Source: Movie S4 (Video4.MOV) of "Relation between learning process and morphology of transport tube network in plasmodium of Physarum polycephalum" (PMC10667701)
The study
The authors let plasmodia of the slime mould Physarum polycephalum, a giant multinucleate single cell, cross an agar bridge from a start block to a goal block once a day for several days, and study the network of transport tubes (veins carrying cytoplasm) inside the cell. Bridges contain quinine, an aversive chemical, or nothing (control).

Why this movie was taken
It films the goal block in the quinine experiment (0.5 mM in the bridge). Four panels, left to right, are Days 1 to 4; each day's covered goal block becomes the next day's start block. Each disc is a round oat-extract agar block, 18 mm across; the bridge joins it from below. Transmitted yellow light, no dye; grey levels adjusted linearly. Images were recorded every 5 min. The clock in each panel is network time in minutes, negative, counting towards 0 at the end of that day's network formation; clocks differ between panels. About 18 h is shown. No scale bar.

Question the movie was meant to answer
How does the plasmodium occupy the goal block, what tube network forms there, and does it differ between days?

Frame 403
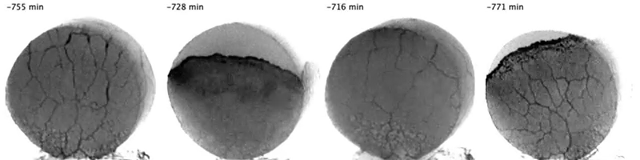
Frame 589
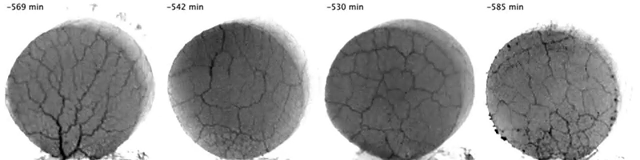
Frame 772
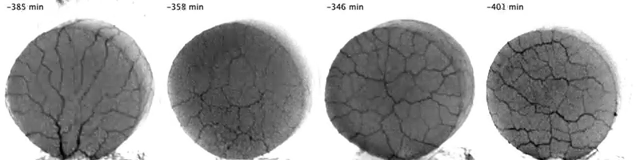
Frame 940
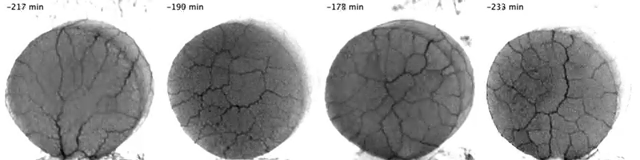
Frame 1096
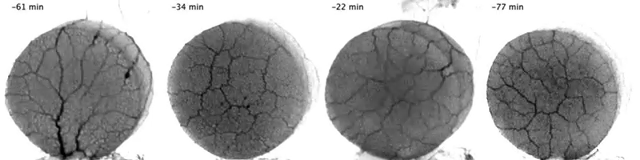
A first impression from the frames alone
The sheet near the inlet breaks into a pale cobblestone mesh that the notes never described. Seen: within roughly 5 h of entry the part of the cell nearest the bridge fills with small pale polygons outlined by fine dark lines. It appears first in the oldest territory while the front is still advancing, and looks different from the long smooth veins farther out. It persists for hours, and finer pale specks later occur elsewhere. Known: Physarum sheets can perforate into reticulate networks and leave slime behind. Inference: the pale units may be true holes opening in the aged sheet, which would be a second route to a network (perforation) alongside vein thickening in an intact sheet. Local food depletion, slime islands or altered agar could also explain them. If they are holes, coverage of the block would be overestimated.

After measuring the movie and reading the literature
Slime mould sheet forms fine pale mesh
On 5 of 8 filmed food blocks, with and without quinine on the bridge, the part of the slime mould nearest the entrance turned into a fine mesh of pale patches about four to seven hours after arrival, but the films cannot tell holes from very thin cell.

First, what could not be tested: no film here has the magnification or dye needed to show bare agar, so whether the pale units are holes stays open.

The mesh itself is real. On quinine Day 3 the sheet near the bridge is smooth with ordinary veins at frame 201, has pale spots by 241-281 while the front is still advancing, and is a patch of pale polygons by 345-407. Before arrival the agar has no such pattern. By eye it occurs in 5 of 8 blocks: quinine Days 1-3 and control Days 2-3, about 4-7 h after arrival. Quinine Day 4 and control Day 1 are ambiguous, and control Day 4 lacks it for 8 h. These are two series, each following one plasmodium. S1 appears to be a second view of the control blocks; S2, too compressed, shows no clear mesh. Quinine is therefore not required.

Age alone does not explain it, but the evidence is mixed. At 7 h local age, compact pale units are at least twice as dense near the inlet as far away in 4 of 8 blocks; 2 of 8 show equal or reversed values, and by 10 h the difference has mostly closed. Gaps between ordinary veins also count as pale units.

The first reader suggested holes. For: the brightest interiors match bare agar in 2 of 5 panels measured, both controls. Against: none of the three quinine panels reaches that level, Day 1 interiors stay at 0.73, and unbroken thin sheet already reaches 0.93-0.94. Unit centres pulse less than ordinary sheet, but a thin film, a blurred hole, and even pale pixels after the Day 3 mesh had gone all do so. I prefer a very thin film between thicker walls (about 42%) over holes (28%). In S1 Day 2 the sheet is thin before the mesh appears, but returning veins confound the apparent darkening of the walls. Mechanism is inference.

The Day 3 mesh mostly gives way to smooth sheet and coarse tubes by about 563-589, by eye; the nearest band's pale fraction does not fall.

The source text read does not describe this stage, and Figure 7 shows only end states. Figures 2, 4, 5, 8 and 10-13 were not viewed. Enclosed empty regions and fine-to-coarse meshes are known in Physarum (PMC7810851; PMC8789834). What remains new is the place and time, in two series. Imaging the inlet sheet at 4-8 h with a dye would settle hole versus film.

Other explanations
1. Very thin continuous film: about 42%. FOR: Q1 interiors are far from bare (median I/B 0.73, brightest 2% 0.82), Q2 0.83/0.94, Q3 0.89/0.96; Q2 and C3 interiors follow the sheet's slow changes almost fully (slope 1.05, 0.89). AGAINST: brightest C2 and C3 interiors equal bare agar.
2. True holes: about 28%. FOR: the brightest 2% reach bare-agar level in 2 of 5 measured panels (C2 1.02, C3 1.01), both controls and none with quinine; real gaps form on the clear bridge. AGAINST: item 1; unbroken sheet already reaches 0.93-0.94 (95th percentile). Unit centres pulse at slope 0.39, 0.27, 0.22 of their ring against 0.87-0.93 for ordinary discs, but ratios of optical density (0.33, 0.21, 0.35) predict this for film and for blurred hole alike. Pale pixels in Q3 at 581-701, after the mesh, give the same low slope (0.44-0.45) at I/B 0.74, so the test is not specific.
3. Agar clearing, slime islands or trapped air: about 20%, not directly tested.
4. Display or compression: under 5% for the Q3, C2, C3 mesh (also seen unadjusted in S1), but possible for late speckle.
5. Quinine needed: rejected by 2 of 4 control blocks.
6. Local age alone: not sufficient in 4 of 8 blocks (near at least twice far at 7 h), but 4 of 8 do not show this and the gap mostly closes by 10 h. Age cannot be separated from position, food or drainage.

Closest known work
Nearest opened: PMC7810851 (passages). Same: Physarum networks enclose empty regions, called 'holes', counted on neutral, nutritive and salt agar; fine mesh refined. Differs: whole exploring cells; the passages read do not describe a late mesh near the inlet of a covered food block. Left as new: that place and time only, in 2 series.
PMC8789834 (opened, passages): early dense mesh refined into tubes between foods. Differs: no sheet breakup.
PMC10667701 (source, opened): coarse mesh or tree at end state.
PMC11879620 and PMC11528663: abstract openings only; network expansion and vein change.
Takamatsu 2009 and Ito 2011, cited by the source for mesh on nutrient, were not opened and may already show this. Seven searches were run; absence from print is not established.

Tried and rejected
Pale maxima count and pale area by distance band: both inflated by vein gaps and entry lobes; Q1, Q4 and C1 high everywhere. Texture correlation: far regions rise too, so not mesh-specific. Brightness-following tests: not decisive, low slope also after the mesh was gone, and choosing pale pixels itself favours low density. 'Bare noise' in a check is contaminated by cell at the inlet and not used. S2 transmission: grey level falls before arrival on Day 1 (1.03 to 0.87), so its numbers are not used. Quinine specificity and a pre-existing agar pattern were rejected. Dark spots that appear inside the C3 mesh from about frame 473 were seen but not analysed.

